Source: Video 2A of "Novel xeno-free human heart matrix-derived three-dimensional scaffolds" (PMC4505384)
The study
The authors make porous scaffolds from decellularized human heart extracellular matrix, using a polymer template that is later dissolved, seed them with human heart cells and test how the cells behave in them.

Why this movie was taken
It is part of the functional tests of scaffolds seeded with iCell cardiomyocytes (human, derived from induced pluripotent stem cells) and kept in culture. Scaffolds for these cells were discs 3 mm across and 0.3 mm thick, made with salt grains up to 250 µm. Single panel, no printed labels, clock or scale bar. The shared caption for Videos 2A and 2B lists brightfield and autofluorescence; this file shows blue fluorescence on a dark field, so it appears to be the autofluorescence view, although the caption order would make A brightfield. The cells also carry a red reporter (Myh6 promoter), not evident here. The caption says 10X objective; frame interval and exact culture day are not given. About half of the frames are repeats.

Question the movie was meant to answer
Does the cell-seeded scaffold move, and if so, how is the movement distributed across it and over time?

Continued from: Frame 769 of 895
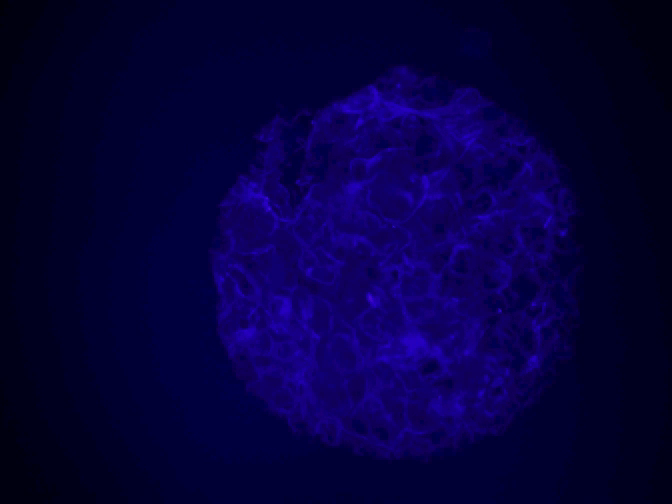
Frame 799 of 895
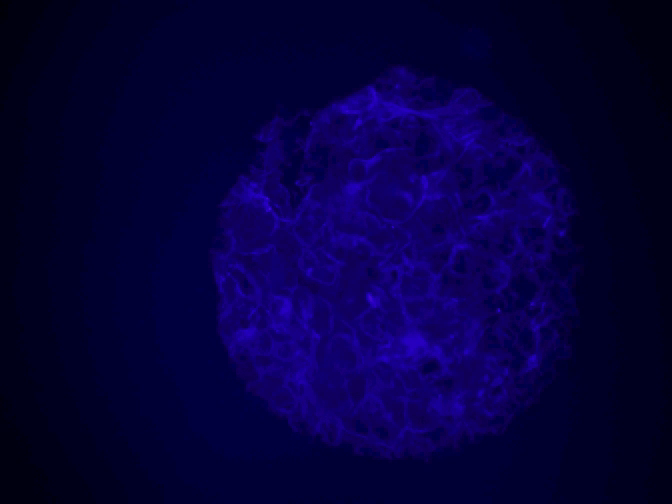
The engineered tissue rests and then begins another beat. Walls and margin opposite the flap complete their return by about frame 772 and stay outward through 794, then start inward near 795. By 799 the far margin has shifted toward the flap by about half of a usual stroke, close to half a percent of the disc's width. The walls around the large central pore move less, the lower margin is already well on its way toward the centre, and the margin just beside the flap hardly moves, as in earlier beats.

The pull comes about 50 frames after the last, in line with the slower pace of the preceding three beats. The pacemaking cells probably keep firing steadily, only more slowly, and calcium is now starting cross-bridge force in the coupled cardiomyocytes. Several regions moving together at the start of the stroke show that the contracting area kept its coupling or its mechanical connections through the slowing.

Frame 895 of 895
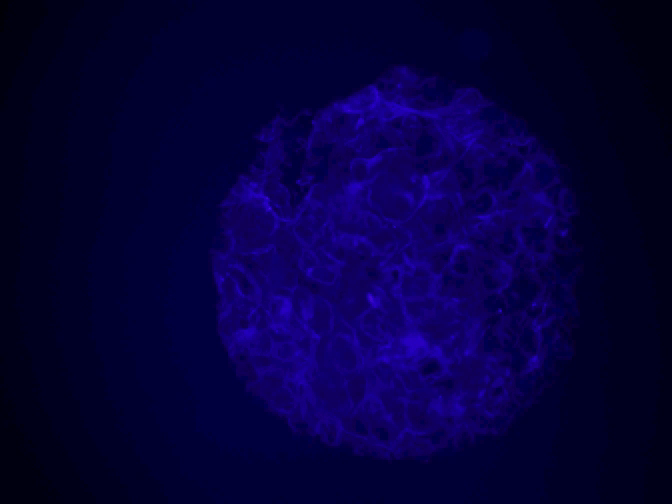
The engineered tissue completes two beats and ends the movie relaxed. The pull that began near frame 795 is furthest in near 807 and over by about 818. After a rest the next starts near 849, is furthest in near 859 and is over by about 871, and the walls stay outward through 895. Both strokes reach about 0.85 to 0.9 percent of the disc's width at the far and upper margins, two thirds of that near the centre and half in the flap, with the lower margin moving toward the centre.

The last pull came about 53 frames after the one before. The five latest intervals average about 51 frames, against 43 for the first twelve, while stroke size and a drawn-in phase of about 15 to 16 frames stay the same. Lengthening rest with unchanged contraction points to slower pacemaking, not weaker muscle.

The relaxed mesh at 895 matches the early relaxed shape to within about a tenth of a percent of the disc's width, so no lasting compaction is visible. Most simply, coupled cardiomyocytes strain an elastic mesh; without calcium or voltage recording, excitation itself is inferred.

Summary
The engineered tissue beats throughout the movie. Cardiomyocytes probably fire together, release calcium and shorten, and their adhesions pass the force to the porous heart matrix, which springs back as cross-bridges detach. The movie opens at the end of one contraction (released by frame 11) and then shows 19 full beats of nearly equal size, with walls furthest in near 41, 85, 123, 169, 211, 255, 301, 341, 389, 429, 473, 517, 561, 605, 655, 703, 757, 807 and 859. None is skipped. The pull is somewhat quicker than the return, and the drawn-in phase lasts about 16 frames each time. The cycle lengthened from about 43 frames in the first twelve intervals to about 51 in the last five, because the rests grew longer. The relaxed mesh has the same shape early and late, so it deformed elastically, without visible lasting compaction.

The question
The movie answers it well for movement and less well for cause. The scaffold moves reversibly and repeatedly. Far and upper margins move most, just under one percent of the disc's width (about 25 µm if it is 3 mm across), the centre about two thirds as far and the flap about half. The lower margin moves toward the centre by about half a percent, and the margin just beside the flap hardly moves. The disc thus shortens by about one percent along one axis and a third of a percent across it. Regions move together to within about one or two frames. In the brightfield recording of the same disc, the edges pull inward, including the margin beside the flap, while debris on the dish stays still, so rocking or stage movement is unlikely. Speed in seconds is unknown, and there is no cell-free disc or electrical recording to prove excitation.

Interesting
First, the beat slowed by about a sixth to a fifth, through longer rest and not longer or weaker contraction. I am sure of the slowing, not of its cause. Cooling on the stage or a change in the medium could slow pacemaking. Short-wavelength light alone is a less attractive cause, because intervals also lengthened in the brightfield recording. Recording at controlled temperature, with and without fluorescence excitation, would test this.

Second, the rhythm is less even in the brightfield recording, where an interval of about 59 frames is followed by one of 36, and two small movements of the far and upper margins, at most about a quarter of a full pull, appear between full beats without a matching pull in the lower margin. Some cells may fire without recruiting the rest, perhaps because coupling is incomplete; iPSC-derived cardiomyocytes are reported to have few, poorly organized gap junctions (PMC9031673). Confidence is low. Voltage mapping over longer recordings would show whether local activations fail to spread.

Third, movement is uneven on every beat. The quiet edge may be better anchored, stiffer or poorer in cells, and a wall that moves far may be pulled by its neighbours. The pattern is certain, the reason is not. Calcium imaging, cardiomyocyte and connexin-43 staining and local stiffness measurements on the same disc would separate these.

